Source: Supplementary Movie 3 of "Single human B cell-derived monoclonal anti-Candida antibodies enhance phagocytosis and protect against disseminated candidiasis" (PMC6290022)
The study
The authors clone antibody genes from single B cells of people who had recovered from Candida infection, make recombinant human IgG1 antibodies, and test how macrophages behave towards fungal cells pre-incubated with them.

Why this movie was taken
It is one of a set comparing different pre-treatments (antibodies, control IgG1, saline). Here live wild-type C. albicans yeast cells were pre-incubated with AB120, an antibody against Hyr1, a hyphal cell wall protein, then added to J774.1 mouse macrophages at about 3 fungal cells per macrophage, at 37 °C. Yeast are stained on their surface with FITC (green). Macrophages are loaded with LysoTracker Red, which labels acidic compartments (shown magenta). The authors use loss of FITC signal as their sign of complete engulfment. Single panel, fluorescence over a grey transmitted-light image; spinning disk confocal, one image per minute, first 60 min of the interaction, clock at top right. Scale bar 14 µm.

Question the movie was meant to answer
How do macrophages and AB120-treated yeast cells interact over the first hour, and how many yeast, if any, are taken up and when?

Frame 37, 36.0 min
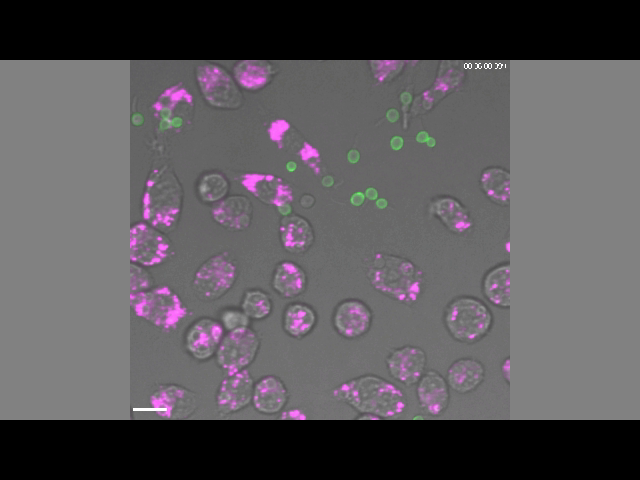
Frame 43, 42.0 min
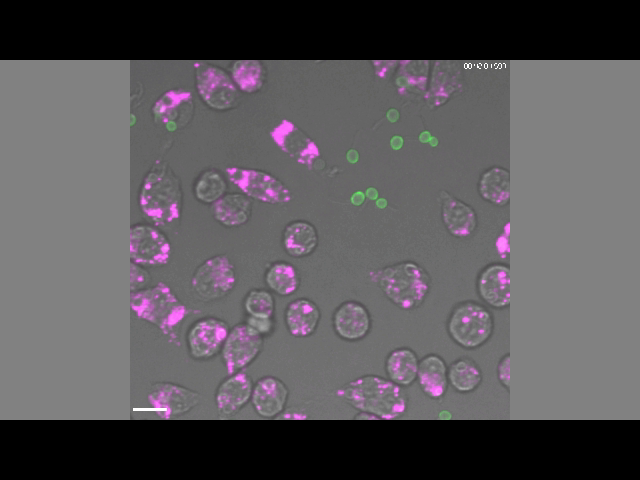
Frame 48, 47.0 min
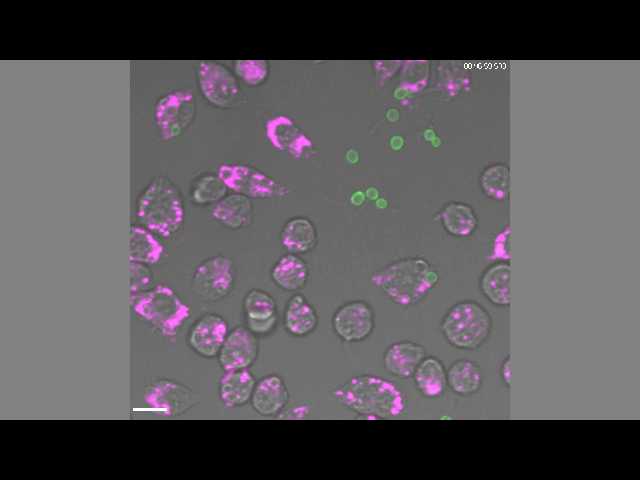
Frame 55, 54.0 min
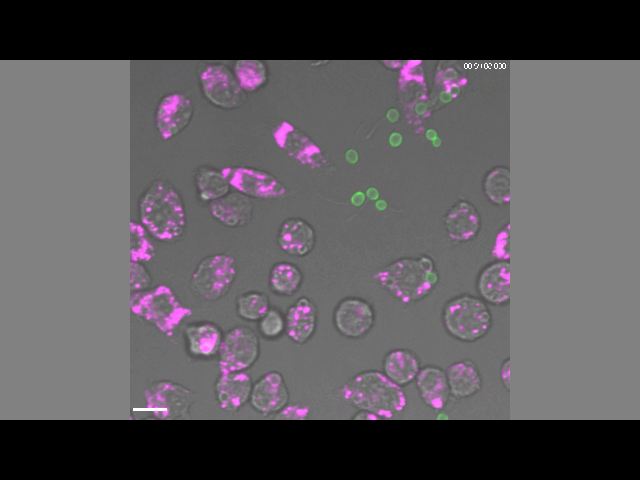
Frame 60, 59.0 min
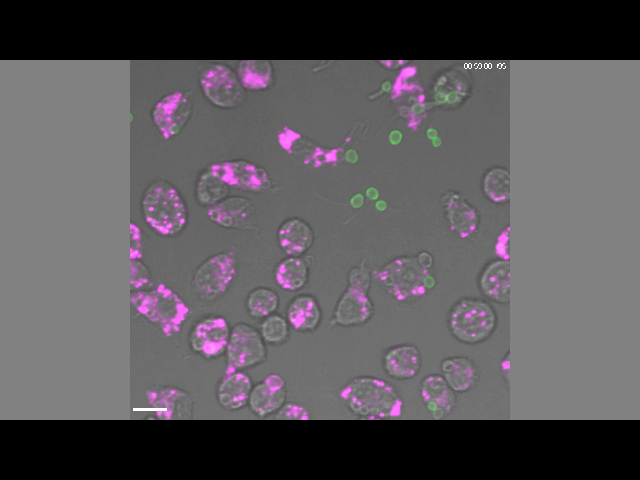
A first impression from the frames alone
One macrophage loses nearly all LysoTracker within about two minutes while several ingested fungi regain FITC. Seen: LysoTracker collapses between 54 and 56 min while neighbouring cells keep theirs. About four FITC-labelled fungal bodies appear where unlabelled outlines lay, and the cell rounds and turns granular with fine filaments inside. Known: acid dims FITC and LysoTracker needs acid, so opposite changes in the two signals fit loss of acidity better than bleaching. Inference: phagosomes and lysosomes fail together, by rupture, proton leak or early lytic death, and the FITC return acts as a built-in pH readout. The return also suggests that ingested yeast keep their label, so earlier FITC loss partly reported pH. Rupture by hyphae is described in other work; the near-simultaneous failure of several phagosomes in one cell is the part worth pursuing.

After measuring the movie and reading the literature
Swallowed yeasts relight as one macrophage fails
In one mouse macrophage, swallowed yeasts that had gone dark regained their acid-sensitive green label just before the cell rounded up and lost 94% of its acid-compartment dye within about four minutes; a few single swallowed yeasts elsewhere also blinked off and on.

What could not be tested comes first: there is no z-stack, pH-insensitive dye or death marker, and I could not count collapses in other cells because my detectors failed. What follows rests on 1 of 1 macrophage.

In that cell the event is real. It had eaten a single yeast at about 26 min and a mother-bud pair at 28-32 min, and their green label vanished, leaving faint outlines. At 54 min one fungus is green again and a second is starting, while LysoTracker is at its maximum. One minute later about four bodies are green, including a mother-bud pair, and LysoTracker has fallen by 70%; by 59 min it has fallen by 94%. The field total holds and the neighbour rises, so bleaching or display change is unlikely. The cell rounds and its transmitted image becomes coarser.

Green returned while lysosomes were still stained, so the phagosomes seem to have failed at or just before the lysosomes, though the lead is a single frame. Eight minutes earlier one fungus in this cell lit for one frame and went dark again in place.

Some measurements go against a simple reading. Green in the cell nearly vanishes at frame 59 and partly returns. Two free yeasts nearby are constant, but a third and the yeast at the cell junction dim at frames 55-57. A shift of focus as the cell rounds is therefore the main rival.

Blinking of single ingested yeasts is clear in one other fungus of this movie and in one each in Movies 1 and 4; the Movie 1 fungus goes from dark to lit six times in frames 34-60, although leaving the plane is not excluded there. Movie 2 is ambiguous. These few cases come from AB120, AB119 and control IgG1 samples, too few to compare treatments.

Blinking is known: C. albicans phagosomes show reversible pH flashes before rupture. LysoTracker loss before membrane rupture is known in pyroptosis. The best reading is loss of acidity across one macrophage, perhaps at the start of lytic death; the loss is well supported, its cause and the death are inferred.

The source paper takes FITC loss as complete engulfment and mentions no relighting in the passages, Figure 8 and review file read; its Supplementary Information was not opened. In the clear cases the loss was reversible, so it may partly report acidity. This does not overturn engulfment times based on first loss.

What is left as new is small: one early case coupling a reversible leak to failure of several phagosomes and the lysosomes, where the closest paper saw flashes without lysis at 3-4 h.

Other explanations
1. Focal-plane change as the cell rounds, 20%. For: it rounds, single plane, bodies dim at 59, two nearby yeasts dim at 55-57. Against: FITC returns while LysoTracker is still at its maximum; at 56 several bodies are in focus while most LysoTracker is gone. Not excluded without a z-stack.
2. Newly arrived external yeast, 3%. Against: dark outlines precede relighting; a mother-bud pair had been eaten; no free yeast is seen moving in.
3. Bleaching, gain change or frame fault, 2%. Against: field magenta and two free yeasts constant.
4. Lysosomes used up by fusing with phagosomes, 3%. Against: fungi should become darker and magenta-rimmed.
5. For blinking: the yeast leaves and re-enters the plane. Against: the outline stays in place in main frames 46-48 and Movie 4 frames 38-42. Open in Movie 1, where the yeast's transmitted image is weak, and in Movie 2, where a passing yeast is also possible.

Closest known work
Nearest: PMC6134096 (opened, passages). C. albicans phagosomes in RAW macrophages show reversible pH flashes, up to six per phagosome, before irreversible rupture. Same: blinking and lasting relighting. Differs: measured at 3 h, single phagosomes, not associated with lysis. Left as new: one cell at 55 min in which several phagosomes and nearly all LysoTracker failed within minutes.
PMC6294780 (opened, passages): LysoTracker declines 6-9 min before membrane rupture in pyroptosis. Same: cell-wide loss. Differs: toxin triggers, no fungi, gradual.
PMC7713255 (opened): phagosome rupture correlates with NLRP3 activation and macrophage death when lysosome insertion is blocked. Differs: inhibitor used, no two-signal minute-scale record.
PMC4324242 (opened, passages): C. albicans in J774.1 with FITC and LysoTracker; FITC used for phagosomal pH; increased killing evident after 3 h. No relighting in passages read.
PMC4363425 (opened, passages): same set-up, LysoTracker acquisition times and lysis; no collapse in passages read.
PMC4888881 (opened, passages): lysosome rupture is thought to contribute to the inflammasome response to hyphae.

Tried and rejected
Searches for other whole-cell collapses, three versions, all unusable: the first flagged 161 events in the main movie, mostly by its nature moving cells; the second found 0 there and so missed the focal cell; the third listed the focal cell among 143 hits, with printed output cut off and only early main-movie hits pictured. No rate or absence can be claimed. The rank correlation of -0.72 between FITC and LysoTracker in the Movie 1 phagosome is dropped: the two colour measures exclude each other at a pixel, and raw channels gave 0.01. Rejected as extracellular: Movie 5 frames 6 and 17, Movie 4 frame 58, Movie 7 frame 5. Movie 2 frames 18, 30 and 35 and Movie 4 frame 11 downgraded to ambiguous.

